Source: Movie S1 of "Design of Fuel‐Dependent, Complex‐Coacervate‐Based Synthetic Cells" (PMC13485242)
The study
The authors make cell-free droplets from short arginine-containing peptides and a polyanion. A carbodiimide fuel (EDC) converts the peptide's C-terminal aspartic acid into an anhydride, which raises its positive charge and its affinity for the polyanion; hydrolysis returns it to the starting peptide. They compare peptides that differ in the type and position of aromatic residues.

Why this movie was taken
It follows one peptide through a fuel cycle. From the text it is most likely W5 (Ac-GRGRWD-OH, tryptophan next to the reactive end) with polystyrene sulfonate; the caption does not confirm this. Standard conditions for this pair are 12 mM peptide, 5 mM polyanion and 25 mM fuel, with 500 nM sulforhodamine as the fluorescent stain. Confocal microscopy, one panel; the false colours presumably run from dark blue (low signal) to yellow-white (high). The printed clock runs from 03m29s to 23m53s, about 5 s per frame; its zero point is probably fuel addition, but this is not stated. Scale bar 10 µm. The lower part of the last frame is blank.

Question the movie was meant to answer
How do the number, size, shape and internal appearance of the stained assemblies change over the fuel cycle?

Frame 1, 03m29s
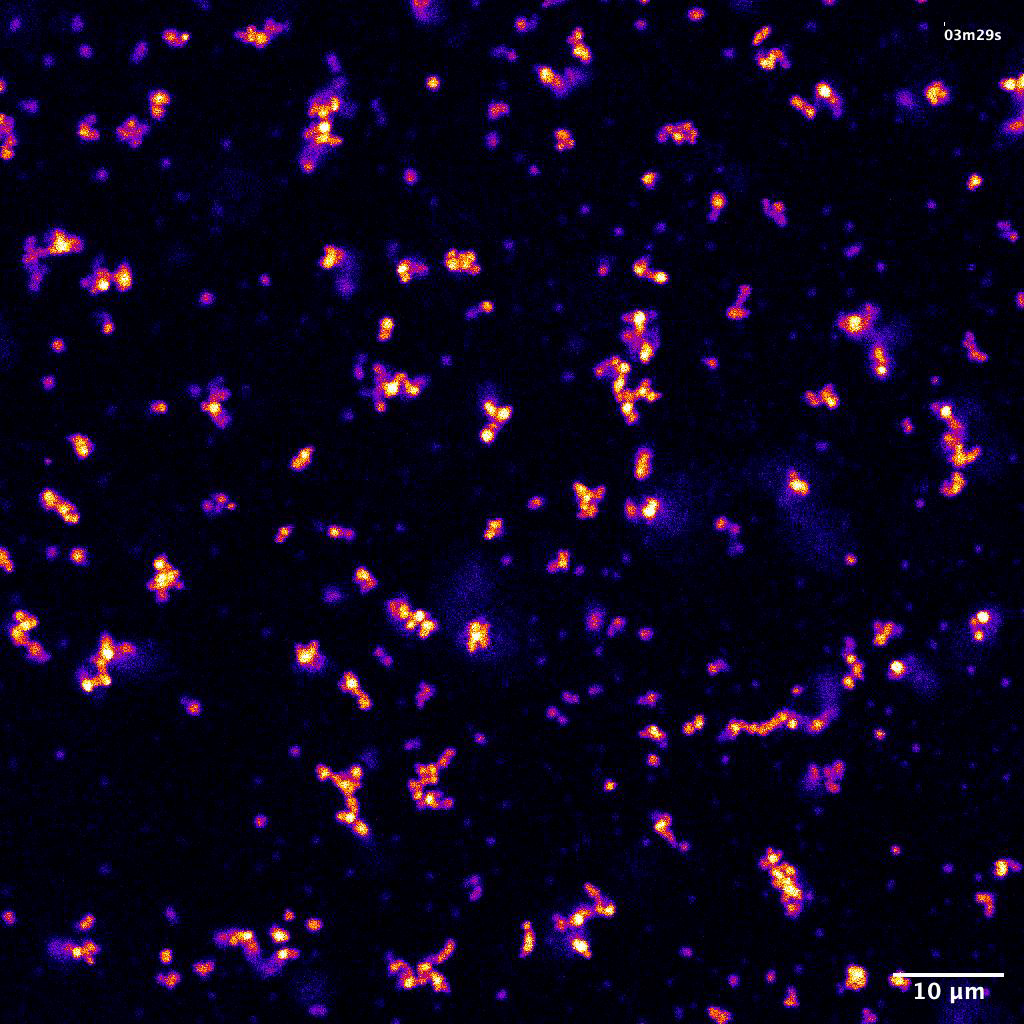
This is a cell-free mixture in which a chemical fuel controls whether peptide and polyanion condense. The peptide, probably W5, carries two arginines, a tryptophan and a C-terminal aspartic acid. EDC converts that aspartic acid's two carboxylates into a cyclic anhydride, so the peptide loses negative charge and binds the polyanion, probably polystyrene sulfonate, more tightly. Water steadily hydrolyses the anhydride, so assemblies that depend on it should last only while fuel replenishes it. Sulforhodamine reports where dye-binding, presumably peptide-rich material collects, not the anhydride itself. The movie tests how the assemblies change as activation gives way to hydrolysis.

At 03m29s the condensed phase already exists, as many separate assemblies in a dye-poor solution. If the clock starts at fuel addition, activation is probably well under way. The units are roughly 1 µm beads, some single but many stuck together in short strings and branched clusters, including one chain about 10 µm long. The beads have touched and adhered without rounding into larger drops, so relaxation is slow relative to sticking. Tryptophan and arginine contacts with the polyanion's aromatic rings could make the material viscous or gel-like, but one frame cannot separate arrested fusion from very recent contact. Faint haze beside some clusters probably comes from parts outside the focal plane.

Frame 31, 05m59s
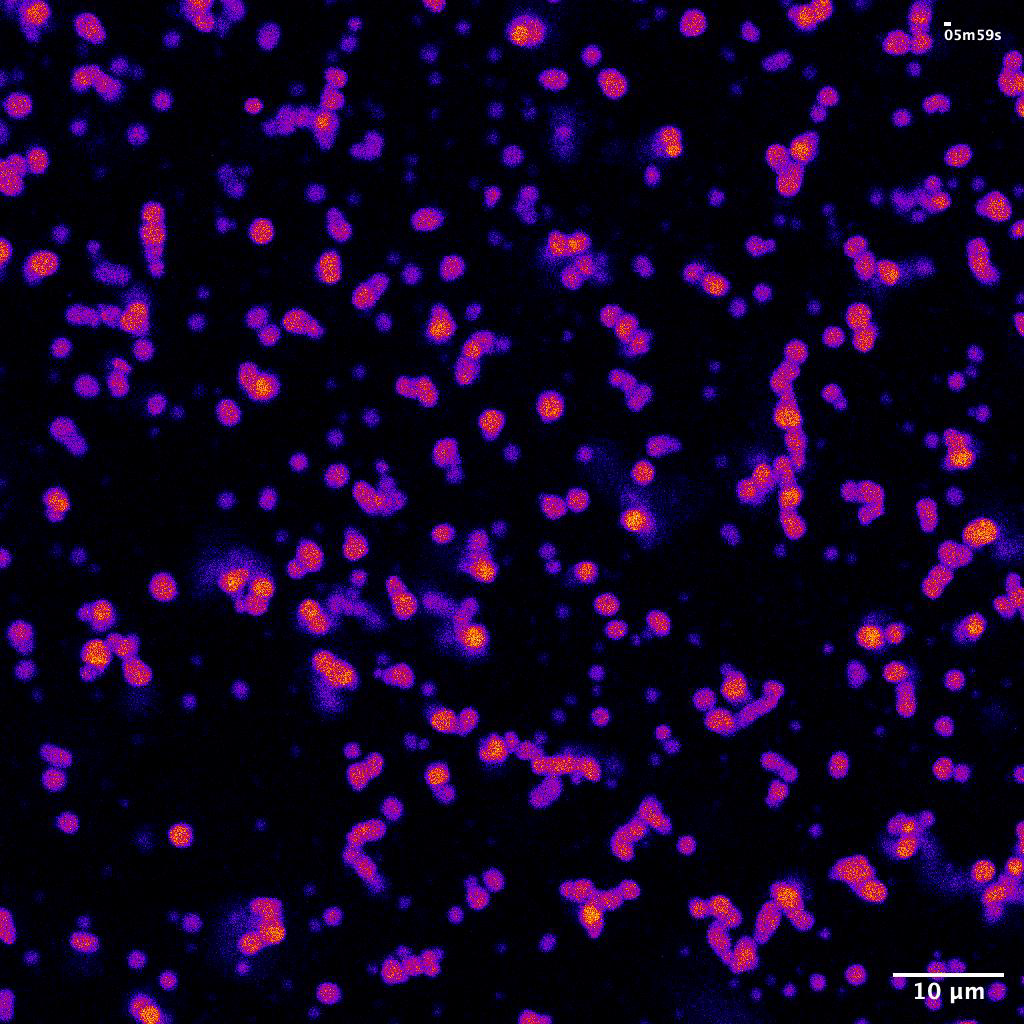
The assemblies are behaving as slow, viscous liquids: they stick first, then coalesce under surface tension over a minute or two. One lobed cluster keeps its place and gradually rounds into a single smooth drop about 2.5 µm across, and the 10 µm chain becomes shorter and thicker with its bead boundaries blurred. This weakens the earlier gel-like reading, because fusion was slow rather than arrested: small fused bodies round off in very roughly 20 to 30 s per micrometre of width. New contacts still outpace relaxation, since bumpy strings persist and one column now spans roughly 17 µm.

The focal plane also holds more and larger drops, which reflects coalescence plus arrivals, probably by settling; continued condensation as fuel activates peptide could add to this, but one plane cannot separate them. Sulforhodamine signal and its background drop together in a single 5 s step at 03m39s and then hold steady, so that step was a change in imaging settings, not bleaching or dissolution. No net disassembly or clear internal cavities appear, so condensed material is still being maintained.

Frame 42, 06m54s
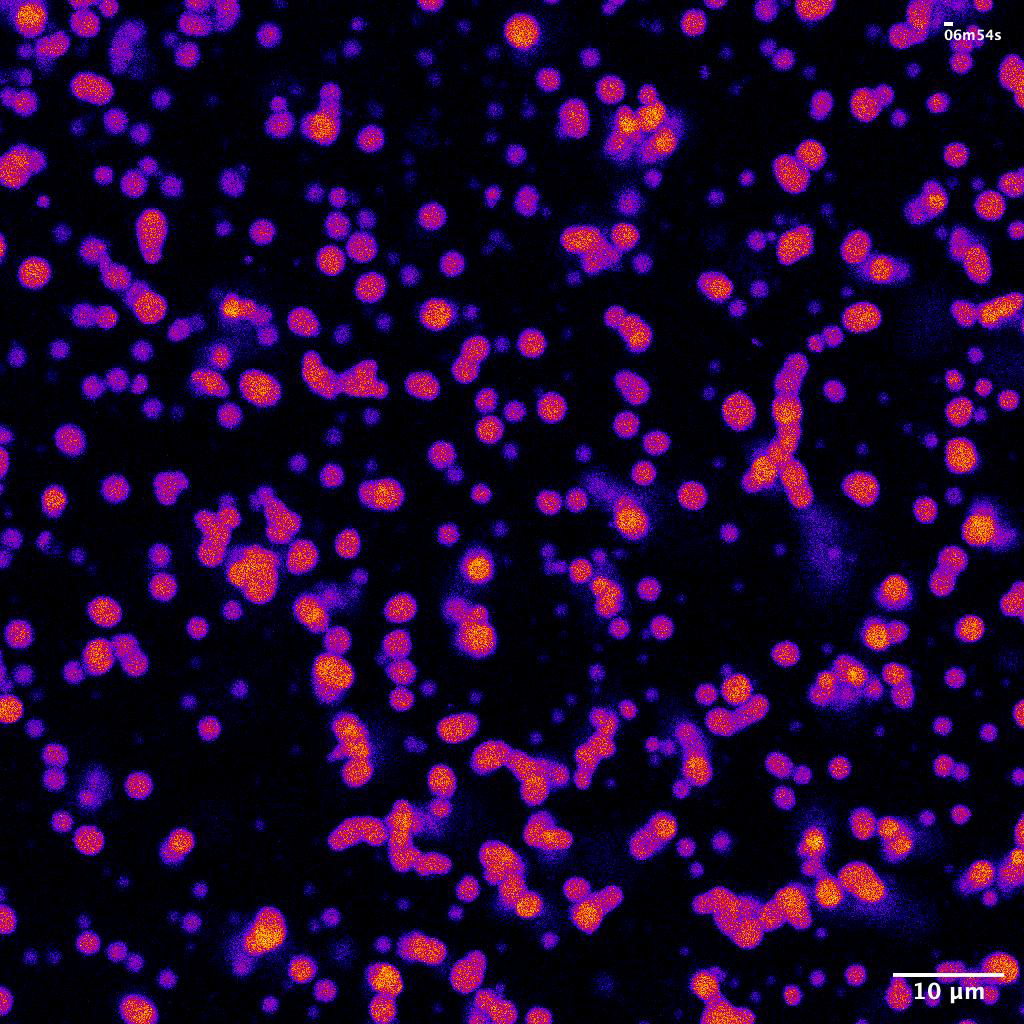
The assemblies keep coarsening by settling, sticking and slow fusion. Several clusters first appear as out-of-focus haze, then sharpen within 5 to 20 s and stay put, so material is descending into this plane, probably onto the coverslip. That strengthens the settling explanation. Isolated drops that hold their positions barely change in size, which argues against much growth by fresh condensation or by transfer from small drops to large ones.

Where beads touch, surface tension continues to win slowly: a stacked pair becomes one smooth oval about 3 µm long within 55 s, and a three-lobed cluster merges into a single elongated drop. The 17 µm column contracts to about 14 µm, thickens and absorbs part of its side cluster. Larger aggregates still receive new pieces before they can round, so branched, lobed bodies persist. Interiors show no clear cavities, and nothing is visibly dissolving, so enough activated peptide probably remains to hold the condensed phase together.

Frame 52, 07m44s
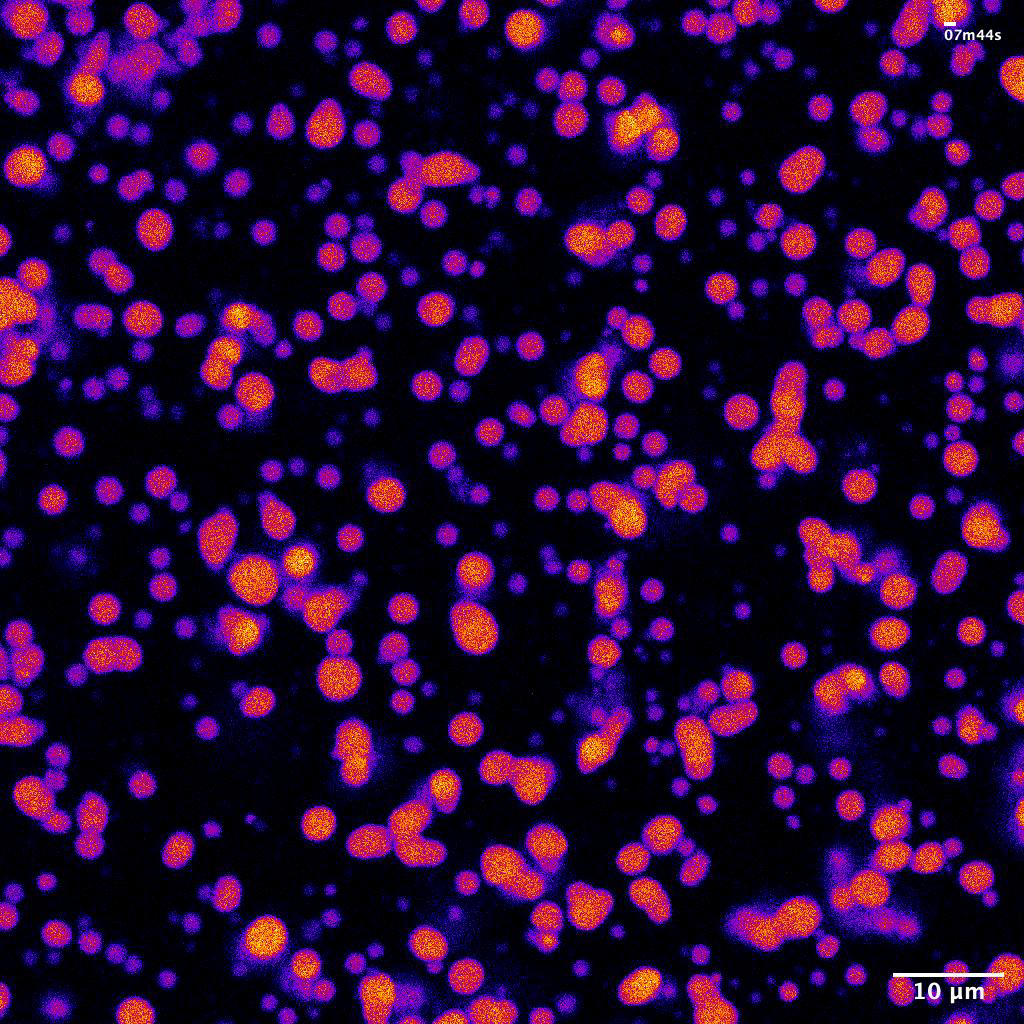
Surface tension keeps reshaping the coacervate at about the same pace, so the material shows no obvious stiffening or softening yet. The long column shortens from about 14 to 10 µm and thickens, drawing its lower arm and side lobe into a smooth Y. A lobed cluster several micrometres wide rounds into a single drop about 4.5 µm across, and a nearby stack of drops becomes one oval. Relaxation over roughly a minute at this size fits a viscous liquid with mobile peptide–polyanion contacts.

Settling still supplies material: the haze below the column resolves within 10 s into a branched cluster, which then stays put and slowly smooths, while other clusters arrive elsewhere. Many small isolated drops hold their size and position, so coalescence and delivery remain the main routes of growth. Interiors stay without clear cavities and no drop visibly dissolves, so hydrolysis probably has not yet depleted activated peptide enough to destabilise the condensed phase.

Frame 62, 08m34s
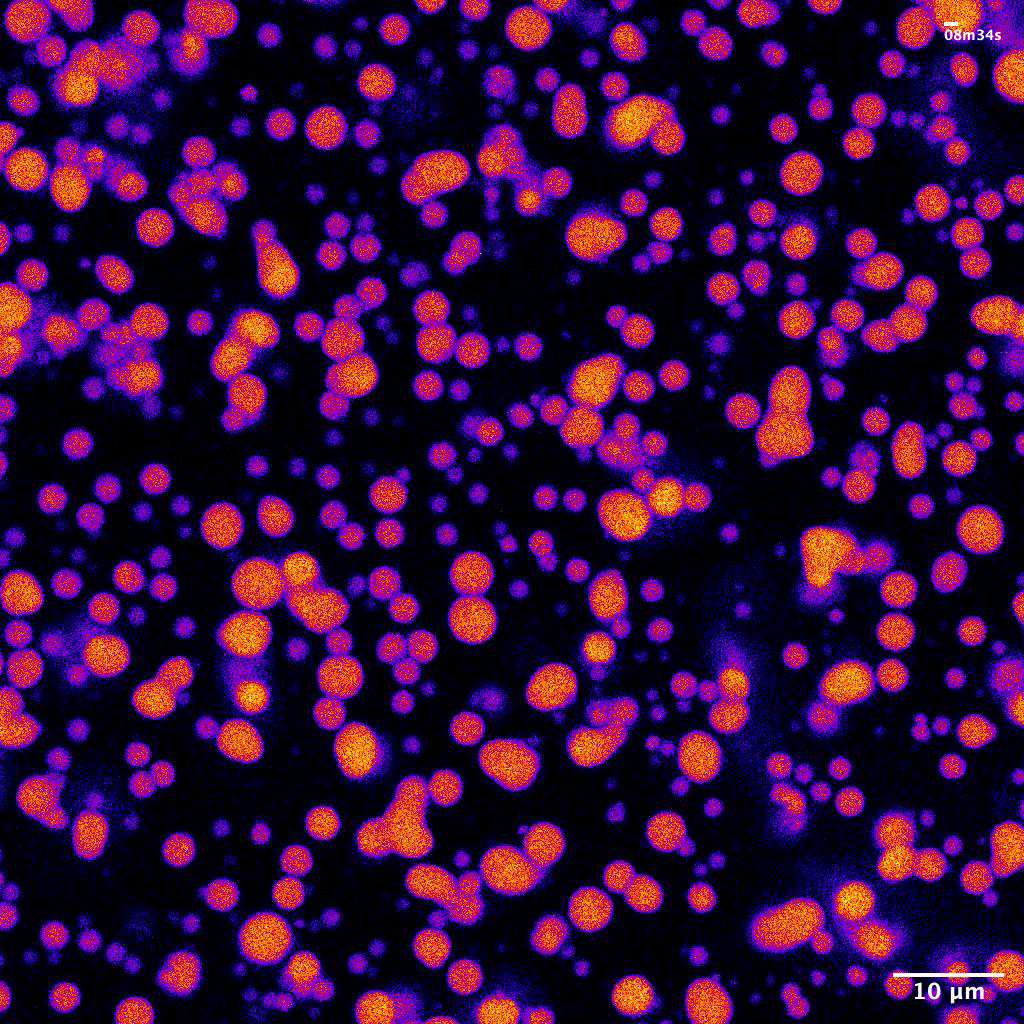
The coacervate is now shifting from branched chains toward compact drops, because surface tension is removing necks and side arms faster than they are replaced at most sites. The former column draws its two lower arms into one broad lobe and is now a two-lobed body about 9 µm long with a smooth waist. A lobed body about 5 µm long has rounded to roughly 4 µm, and a two-part cluster has become a single oval. Across the plane, fused bodies round off in roughly 10 to 15 s per micrometre of width, a rough sign that viscosity is high relative to interfacial tension; this is much as in the previous two and a half minutes, and faster than among the earliest beads.

Contact does not always lead to quick fusion: some neighbouring round drops stay distinct throughout, perhaps because a thin water film still separates them or they sit at different heights. Fresh clusters still settle among older drops. Interiors remain without clear cavities and nothing visibly dissolves, so hydrolysis has produced no detectable breakdown yet.

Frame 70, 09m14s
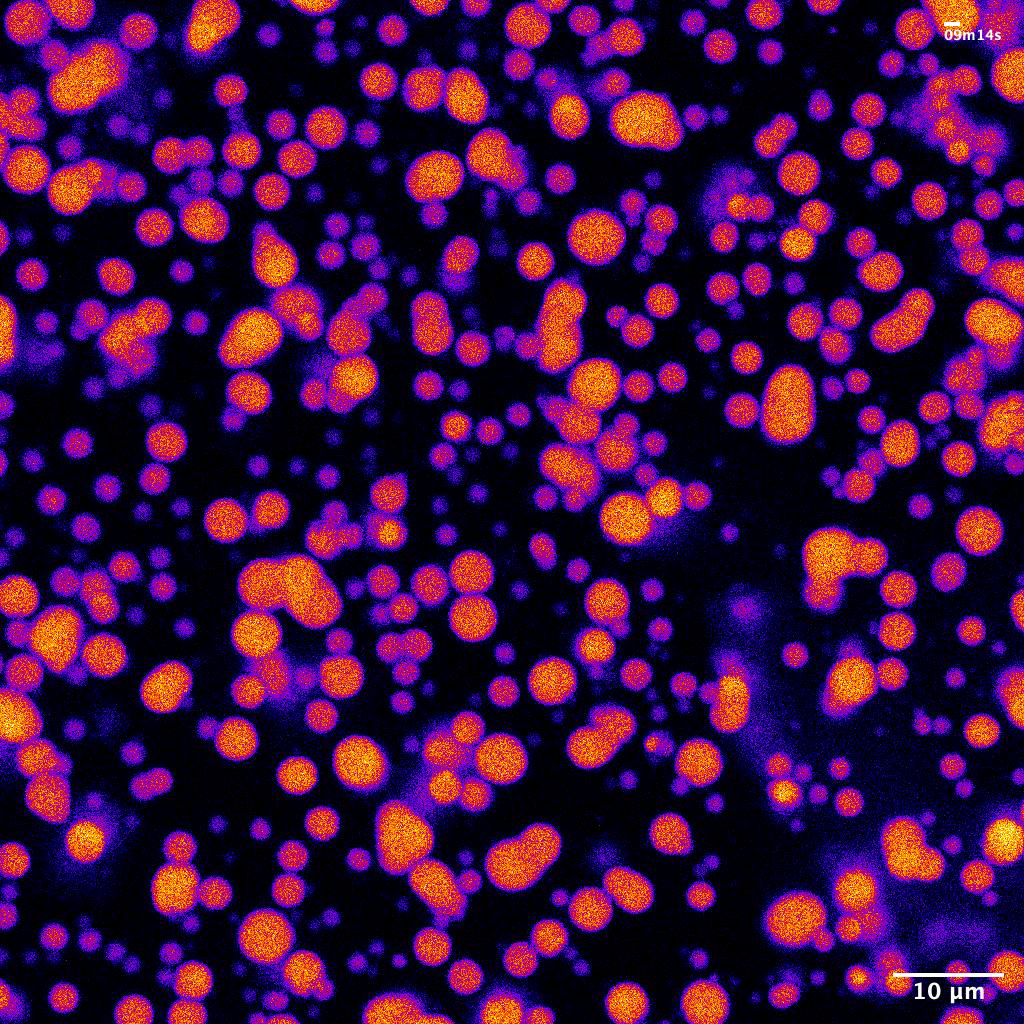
Coalescence is still outpacing breakdown, and one pair now suggests what delays it. Two drops about 3 µm wide stay separate until about 08m49s, join around 08m54s and form one capsule with almost no neck by 09m09s. Once joined, the peptide–polyanion phase flows readily, so the wait was probably for the water film between them to thin and rupture, or for a small shift to bring them together. Other close pairs still have not merged.

Larger bodies relax at the earlier pace: the former column loses its waist and becomes a smooth oval about 7.5 µm long, while three adjoining drops merge into one bent body that has yet to round. A cluster about 8 µm long enters the plane at 08m49s with a blurred lower end, sharpens within 10 s and begins to smooth, so settling still renews the irregular shapes. With no clear cavities or dissolving drops, the condensed phase remains stable and fluid.

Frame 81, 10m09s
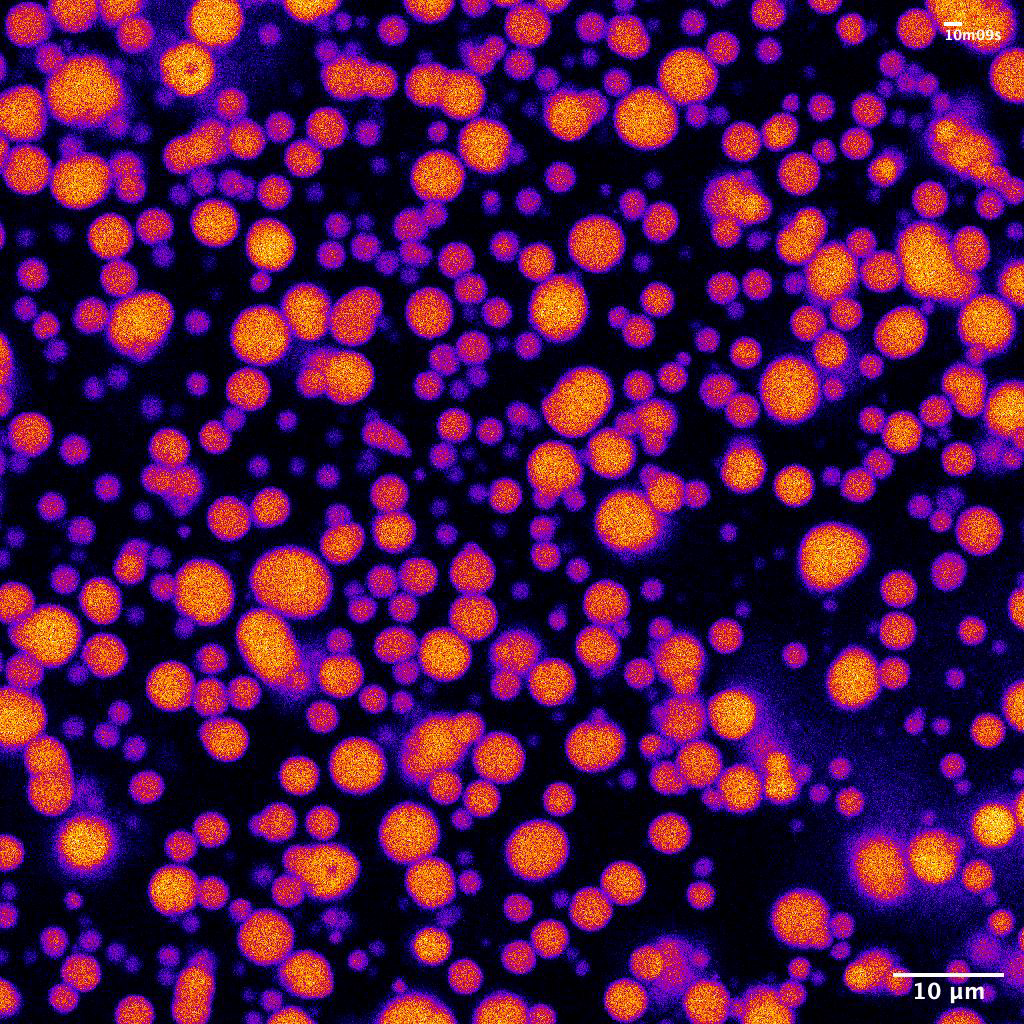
The first clear internal cavities now appear: two drops, about 5 µm wide, each hold a dye-poor spot roughly 1 µm across, near the centre of one and within the other. Both drops arrived in this plane after 09m14s, and the spots are clear only once they are in focus. Dilute solution may have been trapped as lobes of a cluster closed around it, which is my favoured guess. Alternatively, hydrolysis may be lowering peptide–polyanion affinity so that water separates out inside, but nearly all resident drops stay uniform and none visibly shrinks, so general breakdown is not supported yet.

Elsewhere surface tension finishes earlier fusions: the former column becomes a nearly round drop about 5.5 µm wide, the bent three-drop body becomes a broad oval about 7 µm long, and the three-lobed body rounds into one drop. The material therefore still flows at much the same pace, while other touching pairs remain separate and settling keeps delivering drops and clusters.

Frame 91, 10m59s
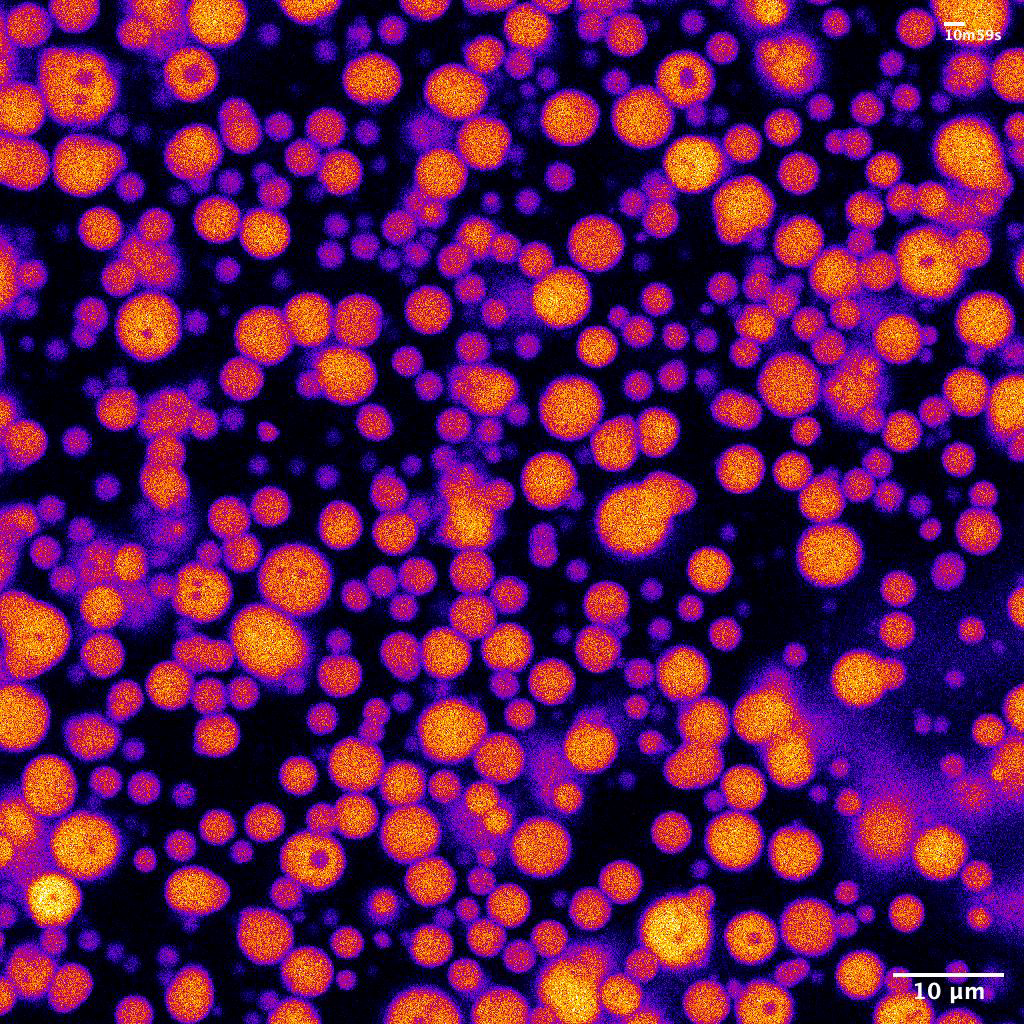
The larger coacervate drops are now forming dye-poor cavities in place. Several that were already in this plane and looked uniform at 10m09s have since gained spots, including a 5 µm drop whose cavity appears by about 10m34s and grows to roughly 2 µm. The two earlier cavities have also widened. This weakens my guess that closing clusters trap solution: probably, as fuel runs down, hydrolysis lowers the peptide's affinity for the polyanion, so dilute phase separates inside faster than it can escape. Cavities favour wide drops while small ones look uniform, as a longer escape path would predict. Trapping could still explain some, such as the former bent body that rounded around a central cavity, and cavities could drift into focus.

The outer drops neither shrink nor dissolve, so this is internal reorganisation rather than net loss. They remain liquid: a capsule-shaped arrival about 5 µm across rounds in roughly 35 s, and a neighbouring pair has begun to merge.

